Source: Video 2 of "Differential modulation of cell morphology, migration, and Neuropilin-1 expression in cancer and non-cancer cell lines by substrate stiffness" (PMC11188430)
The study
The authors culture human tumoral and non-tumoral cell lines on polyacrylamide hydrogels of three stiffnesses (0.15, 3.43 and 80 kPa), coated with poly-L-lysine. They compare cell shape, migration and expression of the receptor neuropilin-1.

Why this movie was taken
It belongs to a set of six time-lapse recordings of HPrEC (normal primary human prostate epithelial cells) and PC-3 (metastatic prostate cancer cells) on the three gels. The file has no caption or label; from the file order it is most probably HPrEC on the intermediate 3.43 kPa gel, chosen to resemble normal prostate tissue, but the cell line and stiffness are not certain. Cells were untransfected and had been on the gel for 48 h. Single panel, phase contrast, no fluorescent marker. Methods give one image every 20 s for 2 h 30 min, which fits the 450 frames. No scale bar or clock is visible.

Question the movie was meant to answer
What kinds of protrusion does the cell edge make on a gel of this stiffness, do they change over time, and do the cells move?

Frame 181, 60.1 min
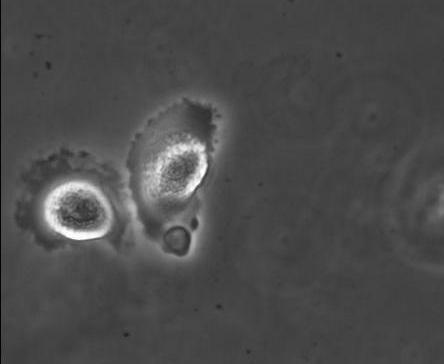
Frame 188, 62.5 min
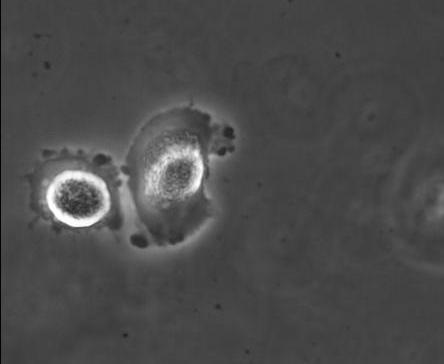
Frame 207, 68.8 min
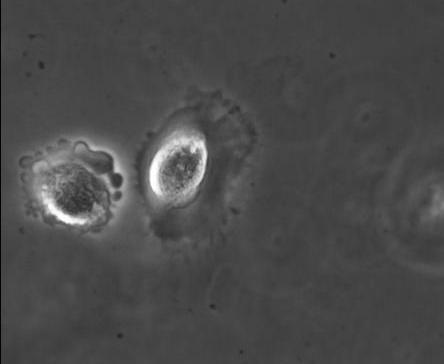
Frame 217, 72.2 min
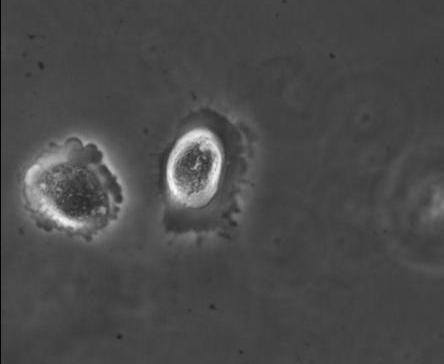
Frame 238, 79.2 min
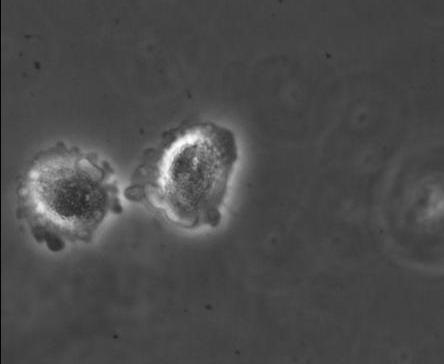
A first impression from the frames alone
Large organelle-free domes emerge as a contracted body collapses, not while it is being gathered. Seen: three times, a steep, bright-rimmed body loses its rim and flattens as large smooth protrusions balloon out. The right cell does this at about 58-60 min and again at 75-79 min (frames 226-238), and the left at 63.5-65 min. The left cell's three large knobs at 28.1 min (frame 85), just before its mound flattens, may be a fourth case. Conversely, the left cell at 25.4 min and the right at 89.9 min are strongly mounded with flat lamella and few large domes. Established: blebs form when pressure lifts membrane off a weakened or detached cortex. Inference: the cortex may yield locally, so cytoplasm held in the mound flows outward and the dome is the mound's outlet. Alternatively, lower myosin II tension and membrane unfolding could occur together without a causal flow. Counterexamples exist: the left cell carries knobs while compact at 62.5 and 141-150 min.

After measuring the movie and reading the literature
Big bubbles commoner while rounded cells flatten
In two cells of one movie, big bubble-like bulges at the edge were commoner while the rounded body was losing its bright rim than while it was gathering, but the link held outside the hand-picked frames in only one cell, and the bulges did not start any more often at flattening than at rounding.

Two normal prostate epithelial cells on a 3.43 kPa gel (identity confirmed in the supplement) repeatedly gather into steep, bright-rimmed mounds and lose that rim. The first reader proposed that large organelle-free domes emerge as the mound collapses, not while it is gathered, and that they may be its outlet.

What counts against this comes first. Bleb activity rose more than 1.5-fold at 4 of 10 rim falls but also at 5 of 12 rim rises, so domes do not begin preferentially at collapse. When the reader's own windows were removed, the association survived in one of two cells (left -0.58, right -0.14). In Video 3 the one measurable blebbing cell showed the opposite sign (+0.21). Of the reader's three events and one possible event, two fit clearly: the right cell at 75-79 min and the left at 28 min. In the left cell at about 63 min, domes were already large on a compact, bright body. In the right cell at 58-60 min the rim was not falling while the domes were present. A large dome also appeared while the right cell's rim was rising, and the left cell blebbed for tens of minutes while already flat.

What remains is a difference in level over the whole movie. In both cells domes were commonest while the rim fell and rarest while it rose, by shuffled eye scoring (left 94% against 35% of frames, right 50% against 8%) and by an automated measure of rapid blob-like change (1462 against 467; 559 against 243). Focus and repeated frames do not explain it. The eye scoring was only partly blind, because the rim stayed visible.

The outlet mechanism is not supported. Sectors losing rim were not consistently those with domes, and the granular area shrank in 9 of 10 falls rather than spreading. Both tests are weak, and domes touching the edge can themselves break the halo that was measured. True body area, dome area, volume, flow, myosin and actin were not measured.

The best account, inferred, is alternation between a bleb-rich state and a lamella-with-mound state, with domes sometimes starting near the end of a mound and then persisting. The paper already describes alternating blebs and lamellipodia in these cells (Figure 3); Figures 4 and 5 were not opened. Pressure-driven inflow, mode switching, and blebs in the passage from round to spread are known. New is only a phase preference that is robust in one cell of one movie.

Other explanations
1. Dome as outlet of the mound (reader). Needs: onset at collapse, local rim loss beside domes, body material spreading, volume transfer. Onset came out against (4 of 10 falls, 5 of 12 rises). Octant test inconsistent: rho left +0.55, -0.71, -0.12, -0.31; right +0.24, -0.12, -0.50, -0.33, 0.00, -0.62, -0.10 (the -0.50 window had no net fall; 8 octants, weak). Granular area shrank in 9 of 10 falls; it grew in right 222-236 (3581 to 3868), and in the non-fall 176-184 (3173 to 3917); the proxy depends on contrast. Volume cannot be tested in phase contrast. For: in 2 of 4 events domes and rim loss coincide, and inflow into blebs is known. About 0.1.
2. Optical: domes touching the steep edge break the halo and lower the rim signal. For: rim scalloped beside domes at frames 190-196. Against: several falls without much activity. A contributor; as main cause of the association about 0.15.
3. Common cause, such as a contractility change with membrane release: not testable here; about 0.1.
4. Chance coincidence in two short single series: the right-cell link may be this, as it vanishes in held-out frames; about 0.05 for the left cell as well.
Focus, drift or repeated frames are not the cause.

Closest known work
Nearest opened: PMC6391022 (passages). In zebrafish germ cells, bleb inflation occurs with cytoplasmic inflow, body contraction and unchanged volume. Same: material moves from body to bleb in general. Differs: seconds-scale single blebs in vivo with measured flow.
PMC3989058 (passages): review of pressure-driven blebs, threshold tension, bleb/lamellipodium switching and blebs relaxing pressure elsewhere. Covers switching and the outlet idea in general.
PMC4773234 (passages): mesenchymal precursors with blebs plus lamellipodia; blebs of rounded cells suggested to start spreading.
PMC4807848 (passages): excess membrane of rounded cells stored in bleb-like protrusions.
PMC4328143: abstract only, not opened.
Left as new: only a statistical preference of bleb activity for the rim-falling phase, robust in 1 of 2 cells, absent in the 1 other cell tested.

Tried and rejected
Footprint segmentation followed the halo, not the margin, so true dome area and body area, the test the reader asked for, were not obtained. Phase-correlation drift gave implausible jumps and was not used. Video 3 right-cell tracking locked onto the image edge; its values (rho -0.11) are discarded. Some shuffled crops were mis-centred; two left frames were interpolated; right-cell crops miss part of the margin. Rim-fall and rim-rise windows were chosen by eye from the rim trace. Eight literature searches gave no title or abstract on bleb timing in a mound-and-flatten cycle; the index is limited.

